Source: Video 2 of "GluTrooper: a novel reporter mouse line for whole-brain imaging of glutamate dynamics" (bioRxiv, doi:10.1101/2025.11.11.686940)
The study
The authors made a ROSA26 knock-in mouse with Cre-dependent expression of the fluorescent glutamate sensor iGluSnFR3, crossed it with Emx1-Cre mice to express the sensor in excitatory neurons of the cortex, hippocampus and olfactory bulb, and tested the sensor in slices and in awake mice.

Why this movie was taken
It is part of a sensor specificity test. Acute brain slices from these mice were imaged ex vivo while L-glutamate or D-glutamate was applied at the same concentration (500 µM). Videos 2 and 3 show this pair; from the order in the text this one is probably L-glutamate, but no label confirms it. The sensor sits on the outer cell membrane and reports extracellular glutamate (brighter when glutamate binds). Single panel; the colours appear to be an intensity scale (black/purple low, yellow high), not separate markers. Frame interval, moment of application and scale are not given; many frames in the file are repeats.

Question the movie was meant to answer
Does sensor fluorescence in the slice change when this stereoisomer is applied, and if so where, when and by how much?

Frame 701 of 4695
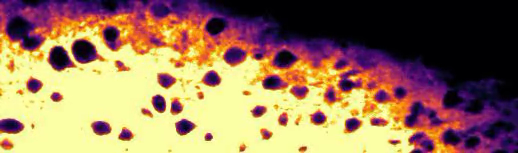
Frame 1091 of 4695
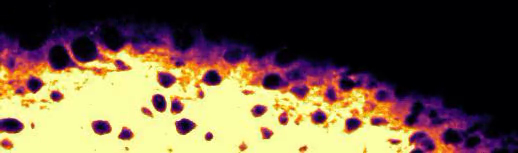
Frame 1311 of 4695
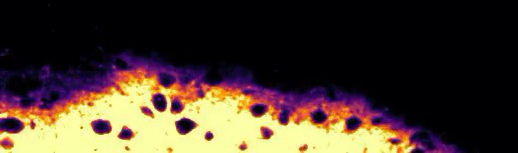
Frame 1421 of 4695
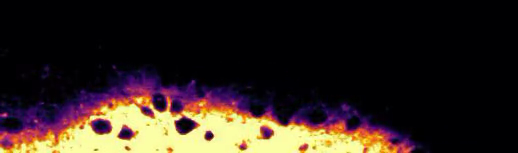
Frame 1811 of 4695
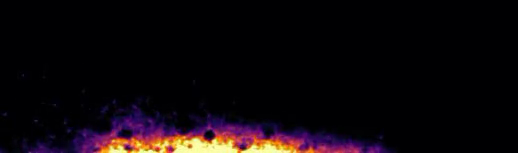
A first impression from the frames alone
New small dark spots appear in the neuropil during the fall that are absent at matched brightness during the rise. Seen: a dark dot beside the triangular soma becomes visible around frames 1263-1322 and is clear through 1381-1498. Another appears a little further along at about 1381-1498, and several specks are scattered in the inner neuropil at 1088-1205. At similar surrounding brightness on the way up (frames 261, 268, 311) I do not see the dot or the second spot. Further dark spots sit in the deepest neuropil at 1498-1732 but not at 209-268. The notes treated the rise and fall as mirror images, and these spots break that symmetry. Known: strong glutamate exposure can make dendrites swell into beads and astrocyte processes swell. Either would make small compartments without sensor inside a sensor-bearing felt. Inference: some spots may be dendritic varicosities or swollen processes left by the glutamate challenge. Rival: a slow shift of the optical section brings other small profiles into view, or local bleaching or unequal dimming exposes profiles that had been masked.

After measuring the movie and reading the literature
Dark spots were mostly there all along
Most of the small dark spots noticed while the glutamate signal fades in one brain slice (131 of 163 counted) were already at the same places while the signal rose, usually a little fainter; the view is saturated and the slice moved about 2 pixels, so they do not show glutamate damage.

As L-glutamate washes into this slice the sensor-bearing neuropil brightens, then dims. Anything lacking sensor inside appears as a dark hole. The first reader saw small holes during the dimming, thought them absent during brightening, and asked whether dendrites or glia had swollen or beaded.

What cannot be tested comes first. There is one L-glutamate movie, no z-stack, no second label and no receptor blocker, so a change of focus cannot be separated from swelling.

The holes are real but mostly not new. The display clips the inner neuropil for most of the pulse, so shallow holes appear only when their surroundings are near the clip. On the rise, after correcting for movement, all four named spots are found: the flank dot in frames 193-257, the second spot in 193-249, one near the edge throughout, and a last one only in 193-217. The stills compared by the reader, 261 onward, fall just after the first two vanish. Across the field 131 of 163 fall holes have a rise partner, and 113 of 134 rise holes have a fall partner, against 22-26% for random sites. For deeper holes it is 82 of 93 and 74 of 82.

The field had also moved. Eleven tracked profiles sit still to about frame 600, then climb 2 px by frame 1400, roughly 1.4 µm by my reading of the Fig. 2 scale bar. The rise-fall difference map shows paired rims around most profiles, as displacement would.

Some asymmetry survives. Fall holes are deeper on average, 33.5 against 29.5; 118 of 176 are deeper, 16 more than doubled against 4 on the rise. Without registration that is 34 against 6. Offsetting the fall match by six grey levels removes it, which shows how small it is but does not prove such an error. The test recovers only about half of painted holes. Eight of eleven cell profiles are also more than 2% larger on the fall, falling to four larger and four smaller with the same offset.

In the D-glutamate and spontaneous movies drift alone changes holes after registration. However, more fade than deepen there, and they are dim, so they show that drift can change holes, not that it explains this excess.

I conclude that saturation, sampling and movement explain most of the reported asymmetry. The cause of the small remainder is untested; depth shift is my preferred inference, minor swelling is not excluded. Beading after NMDA in slices is already known from labelled dendrites (PMC12502544). The paper plots mean fluorescence for this experiment, and no mention of spots was found.

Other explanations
1) Dendritic beading or process swelling. For: beading after NMDA in slices is established; holes deeper (mean +13%); 8 of 11 cell profiles >2% larger at matched level. Against: most spots pre-exist; no row of beads seen; area excess is sensitive to level matching (8 larger/1 smaller of 11 at no offset; 5/4 at 3 levels; 4/4 at 6). Untested with a label or blockers. As main cause of the spots about 4%; as a minor contributor about 15%.
2) Depth shift of the section. For: lateral movement measured; some profiles grow, one shrinks. Against: not measured directly; controls showed more fading than deepening. Contributor, about 60%.
3) Bleaching or unequal dimming. For: right of field darker, left brighter on the fall. Against: local matching leaves an excess. Contributor, about 30%.
4) Compression or fast sampling hiding faint spots on the rise. Averaging fall frames over 5 still leaves 13 vs 5; minor.
5) Noise. Against: same sites in even and odd fall frames, r=0.99 (64 sites).

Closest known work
Nearest: PMC12502544 (opened, passages): 30 µM NMDA for 10 min in acute slices gives long-lasting dendritic beading in labelled dendrites. Same: slice, receptor overload, two-photon. Differs: positive dendrite label and direct bead measurement; here only negative contrast in clipped data. What would be left as new is beading or swelling seen as holes in a glutamate-sensor felt, which these data do not establish.
PMC10570379 (opened, passages): shadow imaging, unlabelled structures dark in labelled extracellular fluid, including swelling/blebbing structures after a laser lesion. Differs: dye not sensor, no glutamate bath found in the passages.
PMC3137632 (search result only, not opened): spreading depolarization and dendritic injury. Five searches found no paper on dark spots in a glutamate-sensor felt after a bath pulse.

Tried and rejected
Whole-image phase correlation gave only 0.1-0.25 px because the brightness envelope dominates; replaced by profile tracking. A first registered comparison said the rise holes were deeper (9.8 vs 6.6); rejected because soma edges were included and linear interpolation blurred only the fall; redone with somata masked, equal pre-blur, cubic shift and local matching. Single-frame spot matching gave only 30-67% fall-to-rise and 50-67% rise-to-fall, as detection sat near threshold; 65-96% and 81-98% against pooled frames, but pools were unequal, so replaced by the symmetric test of a check. An earlier tally of cell sizes (9 of 11 larger) was miscounted; a check gives 8 of 11.

